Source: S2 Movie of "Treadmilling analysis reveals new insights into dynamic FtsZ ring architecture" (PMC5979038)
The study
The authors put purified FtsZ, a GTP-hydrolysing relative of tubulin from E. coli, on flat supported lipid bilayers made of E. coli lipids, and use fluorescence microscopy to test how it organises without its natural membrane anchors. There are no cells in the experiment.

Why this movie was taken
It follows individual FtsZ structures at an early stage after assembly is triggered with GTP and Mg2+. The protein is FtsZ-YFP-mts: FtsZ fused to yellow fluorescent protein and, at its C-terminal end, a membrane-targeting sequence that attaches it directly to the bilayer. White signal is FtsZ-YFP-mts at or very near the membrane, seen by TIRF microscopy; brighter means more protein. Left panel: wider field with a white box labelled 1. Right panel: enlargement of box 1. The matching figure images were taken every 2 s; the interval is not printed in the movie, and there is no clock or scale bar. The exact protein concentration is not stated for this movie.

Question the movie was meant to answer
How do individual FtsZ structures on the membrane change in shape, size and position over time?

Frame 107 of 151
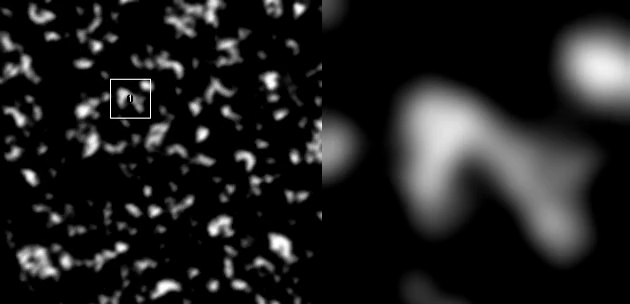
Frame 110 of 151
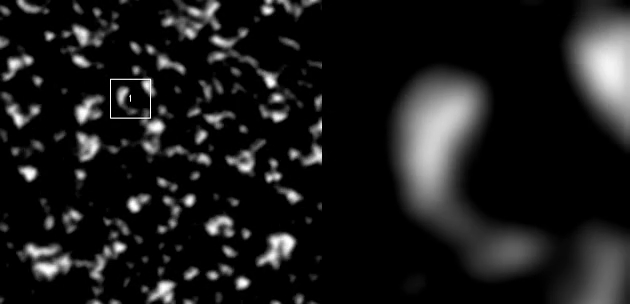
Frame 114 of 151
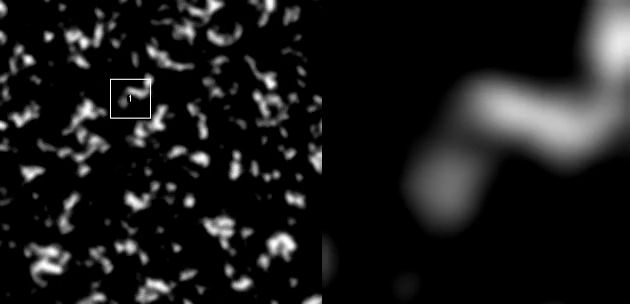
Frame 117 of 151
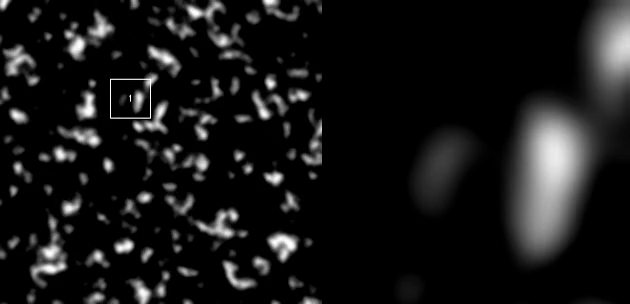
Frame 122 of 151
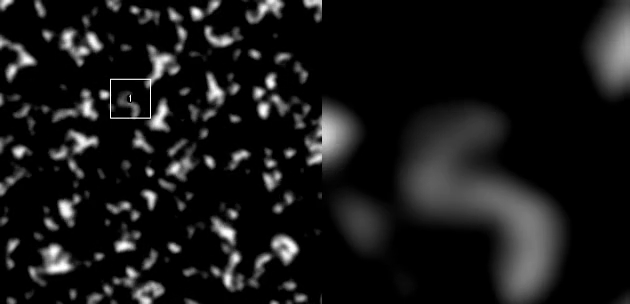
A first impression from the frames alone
FtsZ mass moves clockwise around a curved path, with gain ahead and loss behind, leaving a dim remnant at the old site. Seen: the rod-plus-hook (112) becomes a bright crown with a fading rod (114). It is then a bright rod on the right with only a dim remnant on the left (116-117), and a lower right arc (121). Earlier passages run the same way (41-44, 57-63). Inference: aligned, curved, polar filaments treadmill collectively with one handedness on the membrane, with no FtsA or ZipA present. The background does not say that one small early structure should show a rotational sense. Exceptions exist: an anticlockwise mass shift during a merger (27-31) and an anticlockwise gap jump (109). Clockwise is as displayed, so the true handedness depends on image orientation.

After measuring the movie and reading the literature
Clockwise-creeping FtsZ arc, already in the paper
In one structure of this movie, FtsZ protein moves clockwise around a small circle, gaining ahead and losing behind, and the authors already report clockwise growth, breakage and treadmilling at this very spot.

FtsZ forms short curved filaments with two different ends. With GTP they can treadmill: subunits join one end and leave the other, so the filament advances without individual subunits travelling.

The reader saw bright protein move clockwise in box 1 and leave a dim remnant. That is correct, for one passage in one structure. Frame by frame an arc rooted on the left extends over the crown, separates, and becomes a rod on the right, then at lower right. Its centroid turns about 219 degrees in ten frames, clockwise in 9 of 10 steps. Left and crown signal falls from 1392 to 162 while the right side rises from 199 to 1268, and a faint remnant stays. None of 250 random circles elsewhere has as strong a passage in either direction, though the margin is narrow and the authors chose this box. Drift is negligible.

The interpretation is only partly supported. No movie marks subunits, so treadmilling cannot be separated from sliding of a broken piece; near-balanced loss and gain fit either, and a neighbour touches the arc in frames 114-116. A general clockwise rule is not established by this movie. Outside the passage box 1 takes 47 of 84 steps clockwise, and the wide field leans clockwise at only 62% of 68 sites (+0.061, sem 0.037). Companion movies support the rule better: 70% of 57 and of 60 sites in S1 after frame 40, and a positive mean in S4, with no bias in GTPase-dead protein. The N-terminal-anchor reversal was not significant in my score, and in 200-frame windows the S4 controls failed. For those I rely on the authors' counts (60 and 50 rings).

The source paper already reports this. Fig 1B is this box, frames 40-57, with a polar kymograph, described as polar clockwise growth from a nucleation point with breakage in trailing regions. The text then has free fragments gliding by treadmilling, and Fig 4 gives clockwise rotation, its reversal and its loss. Others found clockwise paths or vortices with FtsA and ZipA.

What remains is that this detached arc moves faster (23 degrees per frame) than the centroid of the rooted arc (4-6). It is one event, and the frame interval is 2 s in the legend but 3 or 10 s in Methods; at 3 s the speed is the published one. I judge the observation real and the finding already in the source paper.

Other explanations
1. Breakage plus sliding or diffusion of an intact fragment, about 20%. For: loss (1230) and gain (1069) nearly balance in frames 113-117 and the arc detaches. Against: 9 of 10 steps share one sign. Not separable from treadmilling here.
2. Merger with the upper-right neighbour as main source of the right rod, about 12%. For: they touch in frames 114-116; the neighbour falls from 974 at 115 to 412 at 118. Against: it brightens from 541 to 974 in 113-115 while the arm forms. A contribution is plausible.
3. Chance shape change or imaging artefact, about 3%. Against: 0 of 250 random circles reach it; negligible drift, smooth brightness. For: narrow margin (7.41 against 7.3) and an author-selected box.
4. Mirrored camera: would reverse the displayed sense; not testable from the file.

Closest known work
PMC5979038 (source, opened) is nearest: same protein, same box, same clockwise sense, breakage and treadmilling; it plots frames 40-57 rather than 111-121. Left as new: only this second passage, no new kind of behaviour.
PMC10709145 (opened): single FtsZ filaments with FtsA, n = 105 trajectories, curved paths 'heavily biased in the clockwise direction'; differs in anchor.
PMC6016244 (opened, passages): FtsZ on low-density ZipA forms clockwise vortices, about 1.8 um/min, slower with GMPcPP (0.3); differs in anchor and stage.
PMC7320174 (opened, passages): FtsZ-YFP-mts vortices at 35 nm/s; mature rings.
Loose and Mitchison: not found by search; known only as cited by the source, 108 nm/s with FtsA.

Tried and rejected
I withdraw my earlier wording that box 1 is directional well beyond chance outside this passage: 47 of 84 steps, and 4 of 250 random circles match frames 1-107.
First chirality score: S2 wide field +0.44 (sem 0.21) at lag 2, sign reversed by mirroring, near zero when shuffled; but N-mts came out positive (+0.28, sem 0.14, wrong sign) and T108A +0.15 (0.06) at lag 1, so it failed its controls, and S1 80-140 was -0.44 (0.27) at lag 4. The replacement power score passes synthetic rotations (+0.99, -0.99) but fails in 200-frame S4 windows.
The 60-75 centroid slope is spoiled by a -124 deg first step. The automatic ring fit in a check landed on the left rod, so the centre was read from the mean arc.

